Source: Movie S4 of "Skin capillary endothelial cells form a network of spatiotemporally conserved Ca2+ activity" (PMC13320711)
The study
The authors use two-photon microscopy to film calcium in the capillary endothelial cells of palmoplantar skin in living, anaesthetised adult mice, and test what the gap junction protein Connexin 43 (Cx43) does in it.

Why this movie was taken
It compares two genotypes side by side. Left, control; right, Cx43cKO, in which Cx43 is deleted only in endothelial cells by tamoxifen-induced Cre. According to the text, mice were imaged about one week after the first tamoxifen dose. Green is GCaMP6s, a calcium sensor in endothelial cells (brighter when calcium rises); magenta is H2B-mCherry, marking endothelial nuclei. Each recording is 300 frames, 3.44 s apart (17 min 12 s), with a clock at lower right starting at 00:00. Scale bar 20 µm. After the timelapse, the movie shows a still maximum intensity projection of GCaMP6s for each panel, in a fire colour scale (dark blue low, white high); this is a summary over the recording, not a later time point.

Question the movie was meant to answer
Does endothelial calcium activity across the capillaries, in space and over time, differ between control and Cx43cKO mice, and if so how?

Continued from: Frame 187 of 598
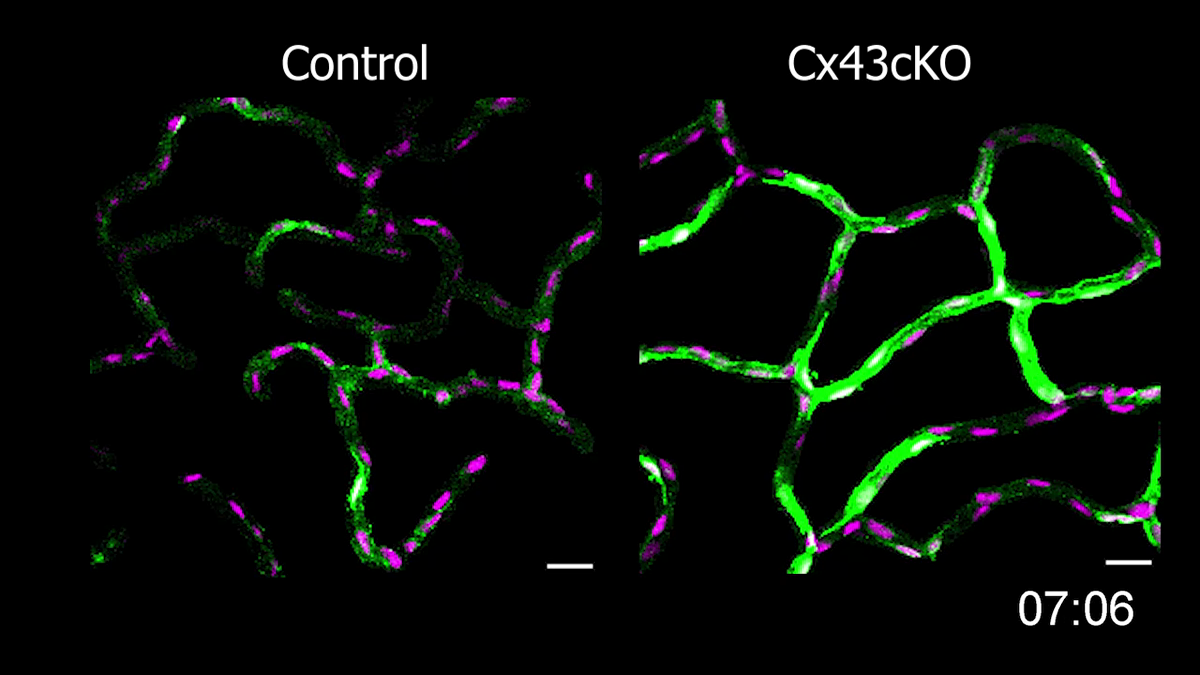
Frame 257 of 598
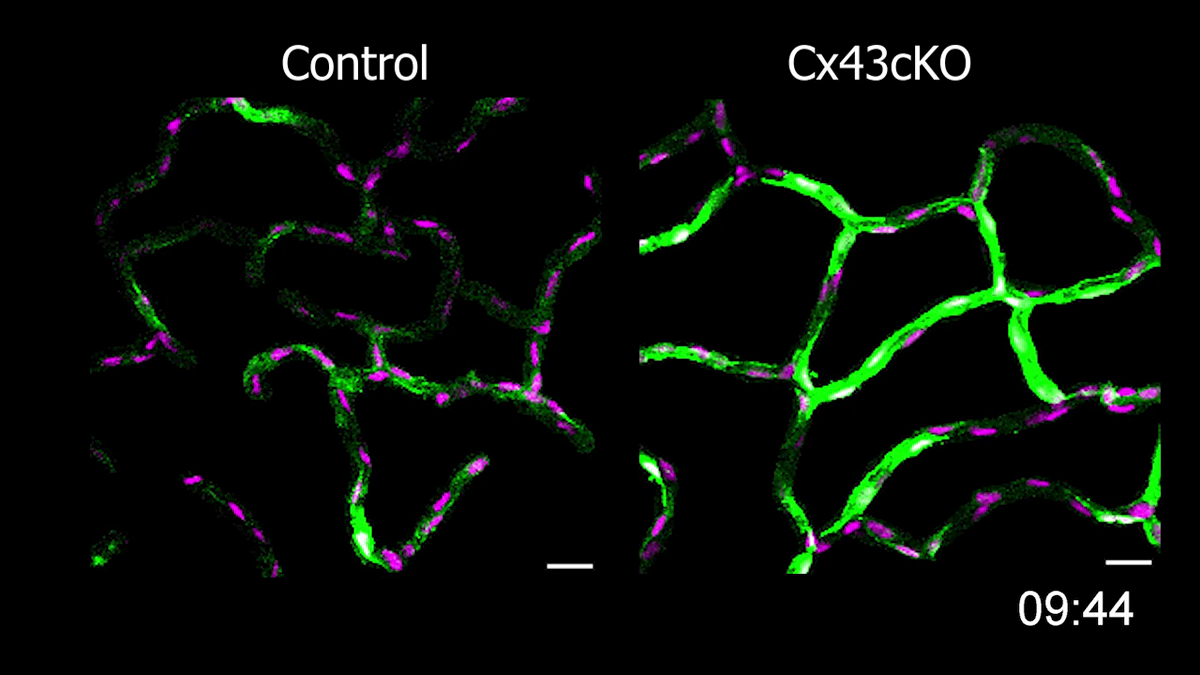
Control endothelial cells keep passing activity between different parts of the network without settling into a lasting high state. In the V-shaped vessel, the mid-arm cell is back down by 07:20, just as calcium climbs beside the bend and, by 07:34-07:44, in the far arm. Both then decline. The bend fires at 09:03 with the far arm and again at about 09:20, and the cell beside it in the first arm is high at 09:44. The right-hand branch beside the connecting segment fires for about 30 s from 08:18. In the upper central loop, the crest is active at 07:03-07:20 and back near rest by 07:27, before the end of the descending limb rises at 07:44-07:58; the crest fires again around 08:25. That silent gap means calcium is not spreading continuously along the loop, so a very slow relay or independent refiring is needed to explain the order.

In the Cx43cKO network, the central cells stay high, now for nearly 10 min, while the arch stays mostly quiet. The vessel below the central-left junction partly relaxes at the end, and calcium rises in the vessel entering that junction from the side and in the upper cross-segment. Prolonged elevation therefore remains adjustable at the edges of the active region.

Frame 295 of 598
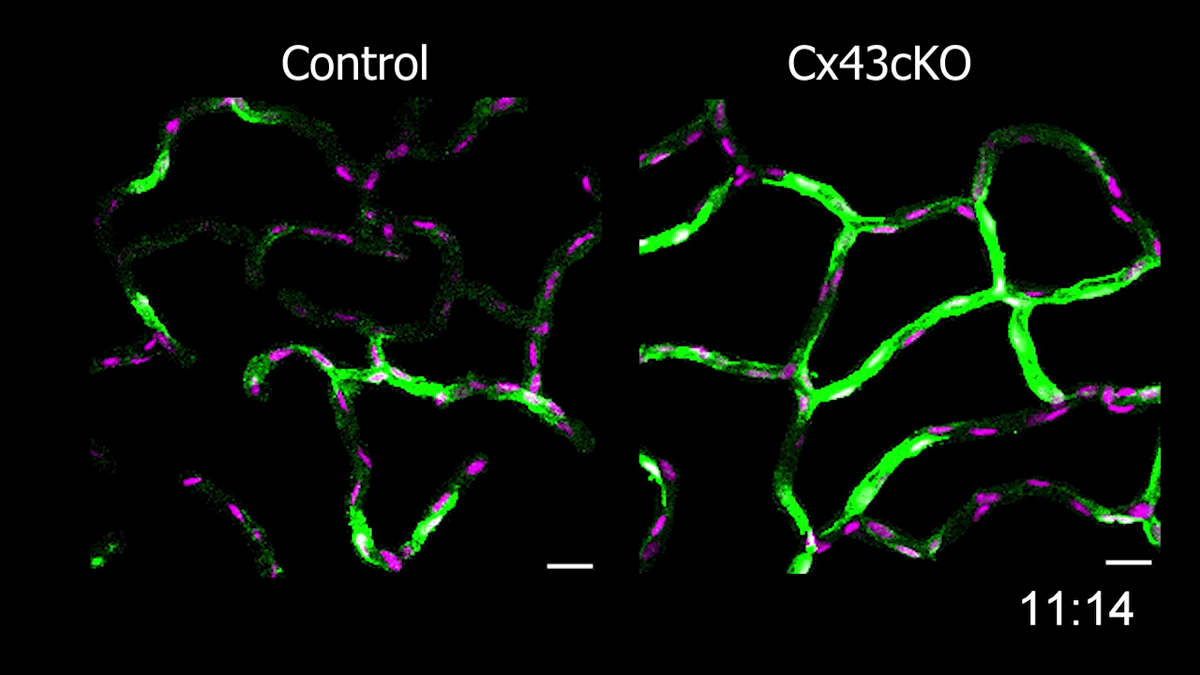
Control endothelial cells refire at familiar sites, and at the end several come up almost at once. In the V-shaped vessel, the cell beside the bend is high until 09:58 and down by 10:15, as the far arm rises. It is high again from 10:36, and at 11:14 both arms are active, so their alternation is not obligatory. The connecting segment brightens at 09:58 and 10:43 with dips between. Between 11:07 and 11:10, a single 3.4 s step, calcium jumps in the upper-left vessel, the cell above the lower-left branch, the right-hand branch of the connecting segment and the vessel beyond the right-hand junction, with the far arm following by 11:14. Quiet stretches lie between these sites, so messenger passage from cell to cell could hardly link them so fast. A shared stimulus, such as a brief change in flow, would fit better, though the movie does not report one and a rare coincidence remains possible.

In the Cx43cKO network, the central cells remain high beyond 11 min. The cell at the foot of the arch is raised until about 11:00 and lower by 11:14, while the lower end of the vessel below the central-left junction dims by 10:15 and recovers by 11:00. Without Cx43, then, persistent cells still border ones that can clear and raise calcium again.

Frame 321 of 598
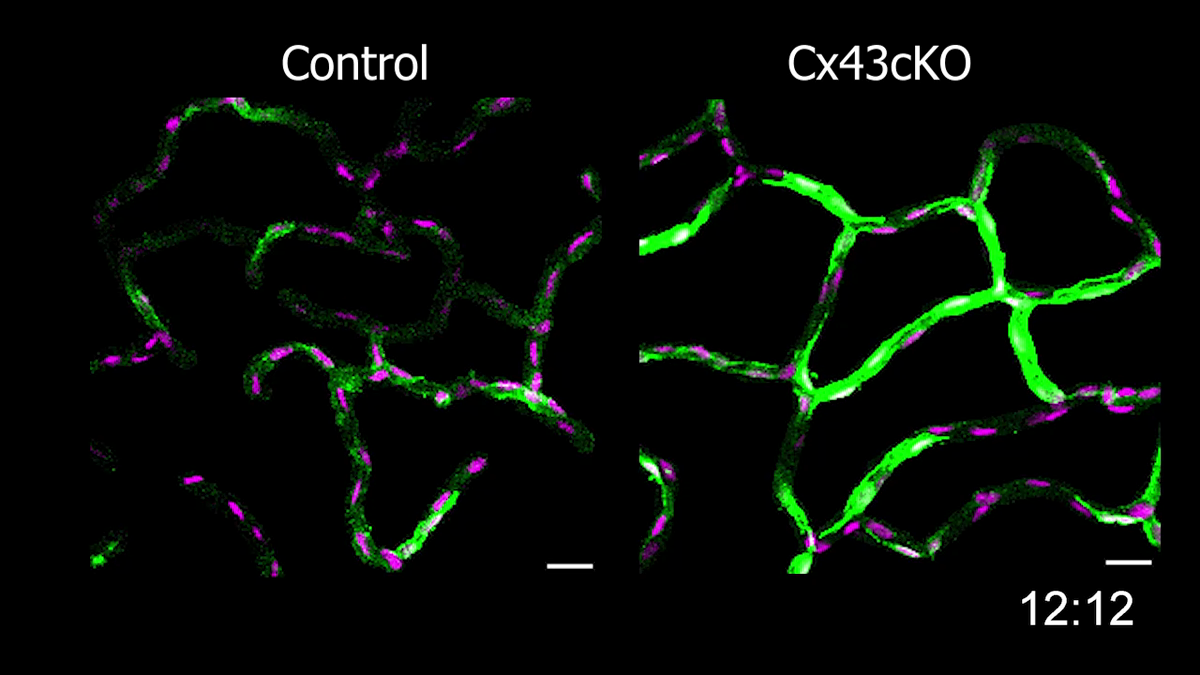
Control endothelial cells that were raised together now clear separately, which argues against a single shared shut-off even if one stimulus started them. The connecting segment is low by 11:41 while its right-hand branch stays high, falling by 11:52; the segment then rises weakly at 12:02. Beside the V-shaped vessel's bend, calcium that has been high since 10:36 falls between 11:41 and 11:52, more than a minute later, and the far arm is the more active one by 12:12.

Two pairs of cells fire close in time again. The cell above the lower-left branch is high at 11:34 and lower at 11:38, and its neighbour across the junction then fires briefly at 11:41. Around 01:29-01:50 the order was the opposite, so no fixed direction of messenger passage is supported. In the upper central loop, the crest is active at 11:34-11:41 and the descending limb, weakly, at 12:12, a half-minute lag that allows independent firing.

In the Cx43cKO network, the central cells remain high past 12 min. Calcium rises again at the arch's foot by 12:02, while the vessel entering the central-left junction from the side weakens, so modulation stays at the edges of the persistent group.

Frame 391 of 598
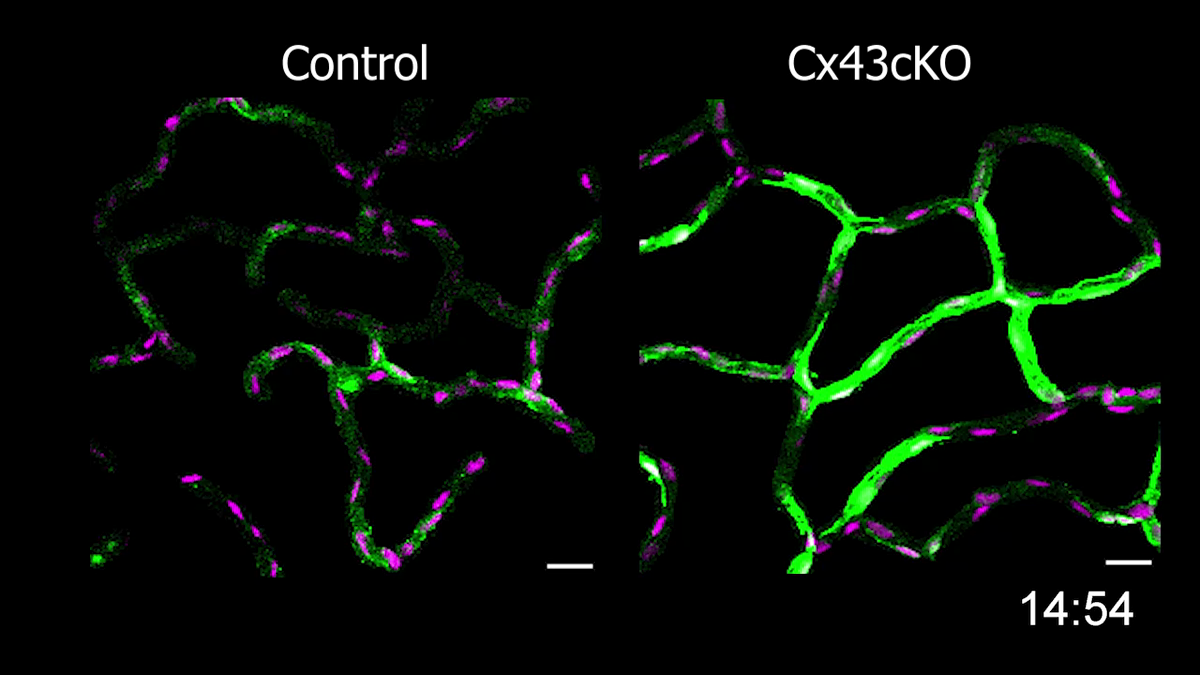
Control endothelial cells continue to raise and clear calcium locally. The far arm of the V-shaped vessel stays active through 12:40, is lower by 13:04, rises again around 13:59-14:26 and is near rest at 14:54. The connecting segment is moderately active at 13:00-13:04 and falls by 13:11, just as its right-hand branch starts to rise; the branch is high by 13:28 and clears by 13:42. A messenger passing along the branch would fit this lag of about 10 s between touching cells, but at 06:11-06:35 the branch fired before the segment, so no fixed direction is established. The upper-left vessel holds raised calcium from 12:43 to 13:14, fires again around 13:59 and is quiet by 14:26, so refilling and clearance still work late in the recording.

In the Cx43cKO network, the central cells remain high almost to 15 min. The upper cross-segment and the cell just below the central-left junction are both raised at 12:40 and lower by 13:04, while the arch's base relaxes. These short rises border cells that never visibly clear, strengthening the view that persistence is a state of particular cells, perhaps maintained by continued calcium entry, and not of the whole network.

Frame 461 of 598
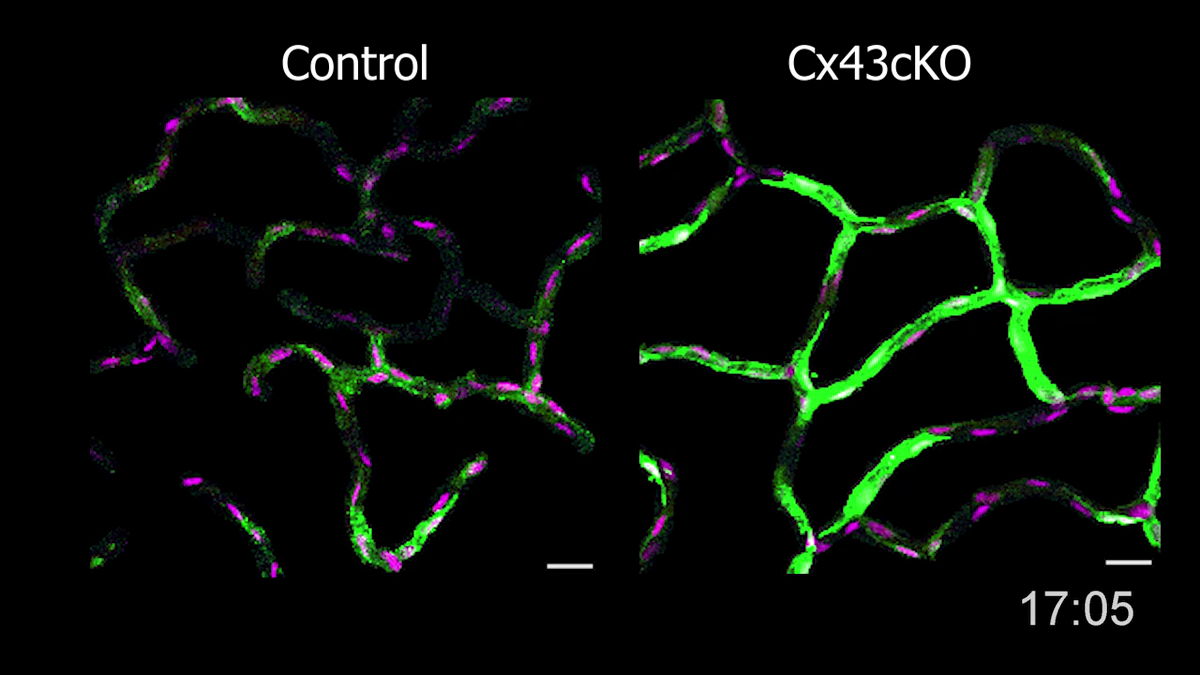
Control endothelial cells are still releasing and clearing calcium at the end of the recording, so their pulsing has not run down over 17 min. The right-hand branch beside the connecting segment is high at 15:18-15:35, near rest by 15:46, high again at 16:41 and low by 17:05. In the V-shaped vessel, the cell beside the bend is high from about 15:35 to 15:46 and quiet at 16:13. The far arm fires at 16:41 and is still high at 17:05, when the first arm has risen again. The end of the upper central loop also fires at 16:41, separated from these sites by dim stretches, so distant cells can coincide without a visible wave.

In the Cx43cKO network, the central cells remain high to 17:05, with late rises near the arch's base, in the vessel entering the central-left junction from the side and, briefly, at the upper-left branch. Within these two fields, losing Cx43 goes with prolonged calcium in particular cells, as if Cx43 normally helps end or redistribute the signal; baseline sensor level remains a caveat.

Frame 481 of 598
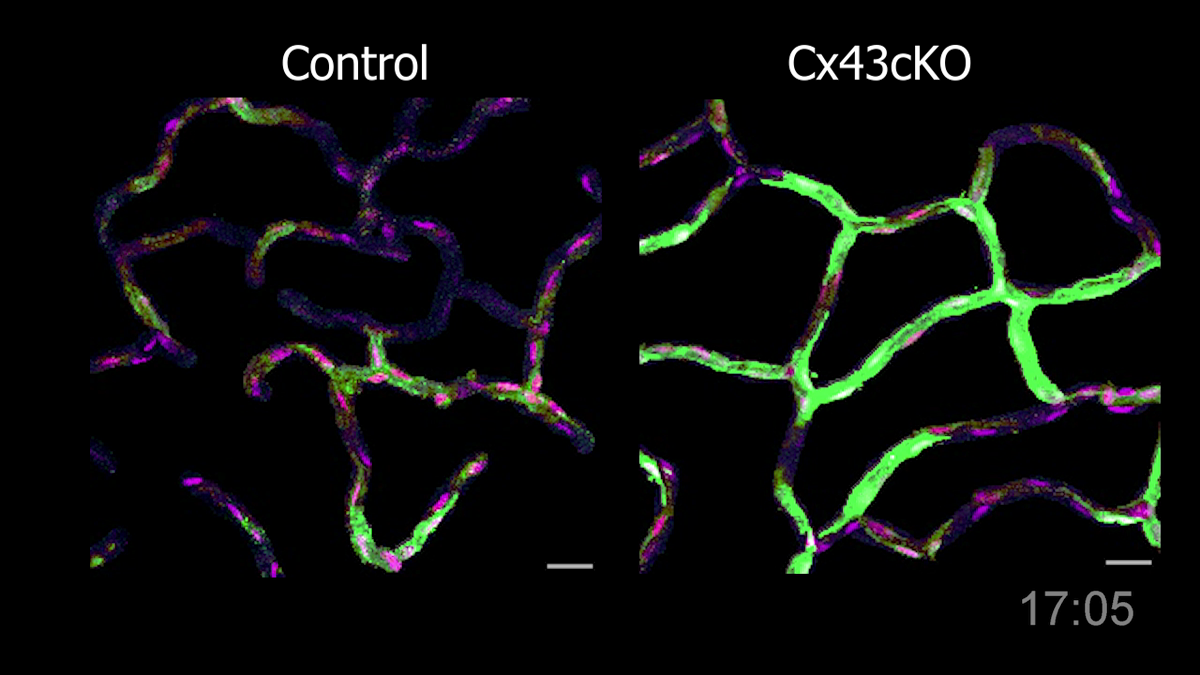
No new calcium change occurs here: the recording has ended, with the clock held at 17:05, and the apparent rises are the peak-GCaMP6s summary blending in.

The emerging summary begins to show how unevenly control endothelial cells signalled over 17 min. Higher peaks appear in the upper-left vessel and its side branch, the crest and descending limb of the upper central loop, and the cells around the connecting segment, all sites seen firing. The long curved vessel between the loop and that segment stays low; its cells stayed near rest throughout the timelapse, because of weak stimulation, weak coupling or less sensor.

In Cx43cKO, moderate peaks appear along the arch, which was seen rising only modestly, while the stretch below the central-left junction stays low in places. Peak height cannot distinguish one pulse from prolonged elevation; that difference rests on the timelapse.

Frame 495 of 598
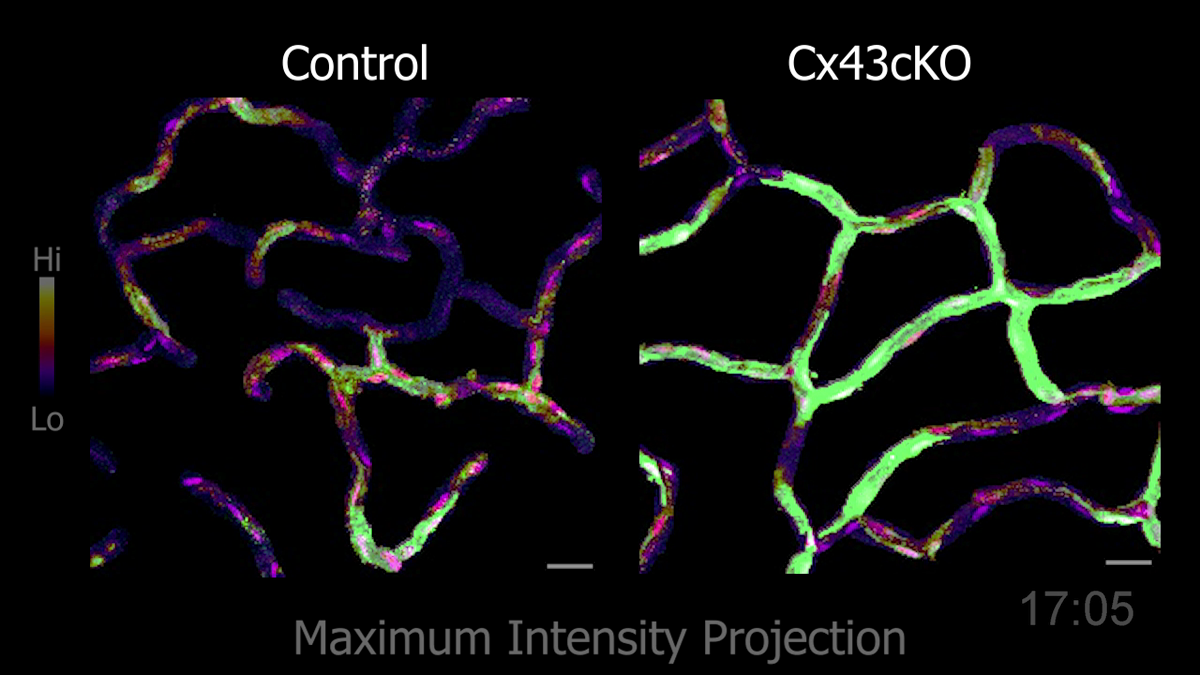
The endothelial cells show no new calcium change here, because the clock stays at 17:05 and the peak-GCaMP6s summary is still blending over the last timelapse image.

As the summary strengthens, control cells show patchy peaks: high stretches about a cell long in the upper-left vessel and the loop's crest border cells that never rose much. That fits the local pulses seen earlier and suggests that even with Cx43 present, strong release often stops at cell boundaries instead of sweeping the network. The bend of the V-shaped vessel and the connecting segment also stand out, as expected for sites that fired repeatedly.

In Cx43cKO, the highest signal still runs through the same adjoining central cells, while the arch and the lower right vessel reach only moderate, uneven peaks. Loss of Cx43 therefore did not raise every cell equally. Leftover signal from the last image still adds to these levels, so exact peaks should wait for the finished projection.

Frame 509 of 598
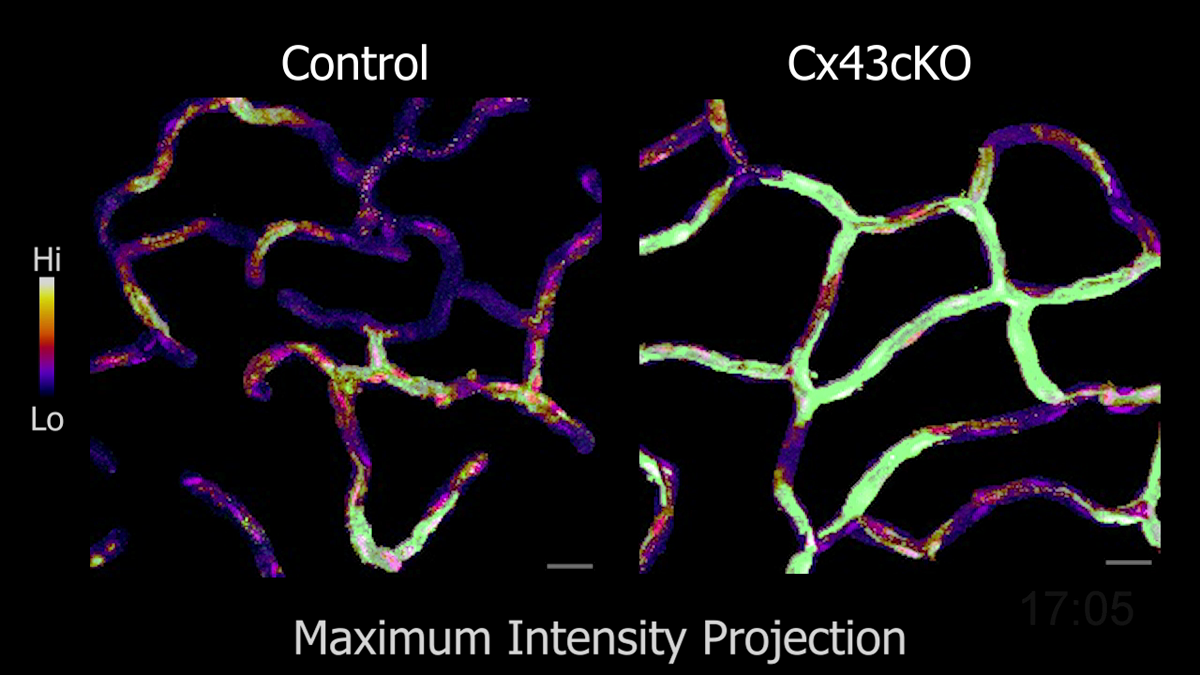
The endothelial cells show no new calcium change. The clock is fading out at 17:05, and the peak-GCaMP6s summary is only strengthening over the last timelapse image.

What the summary adds is where control activity clusters. The longest nearly joined run of raised peaks spans the connecting segment, its branches and, after a short low stretch, the cells at the right-hand junction, where cells had repeatedly fired near one another. In the upper-left vessel, high cells are instead separated by longer low ones. Cells may therefore share messengers or stimuli better in some neighbourhoods than in others, but a peak map discards timing, so a run of high cells could equally come from separate pulses added together.

In Cx43cKO, the high central cells still meet much lower stretches, notably below the central-left junction, so even a persistently raised cell need not bring its neighbour to the same peak. Residual timelapse signal still prevents a fair comparison of levels.

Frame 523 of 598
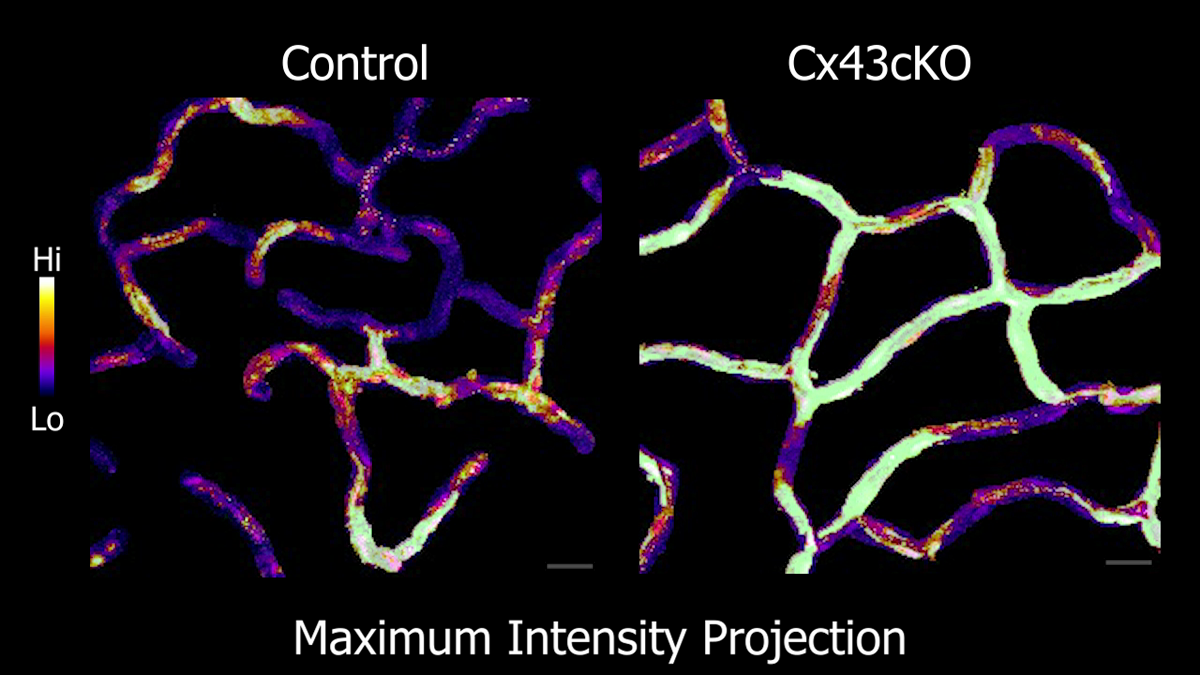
The endothelial cells show no new calcium change: the clock is gone, and what still shifts is the last timelapse signal giving way to the peak-GCaMP6s summary.

With less of that leftover, control cells at the bend of the V-shaped vessel and in the connecting segment still sit near the top of the scale, close to the high central cells in Cx43cKO. Some control cells can therefore raise calcium strongly with Cx43 present, so the genotypes probably differ more in how many cells reach high levels and how long they hold them than in the ceiling itself, although saturation could hide higher knockout peaks.

In the Cx43cKO arch and lower right vessel, high peaks run as narrow lengthwise strips beside low wall. These may be single elongated cells, or parts of them, responding separately from cells sharing the same tube. Isolated high pixels in the control's upper side branch are more likely noise kept by the projection than calcium rises.

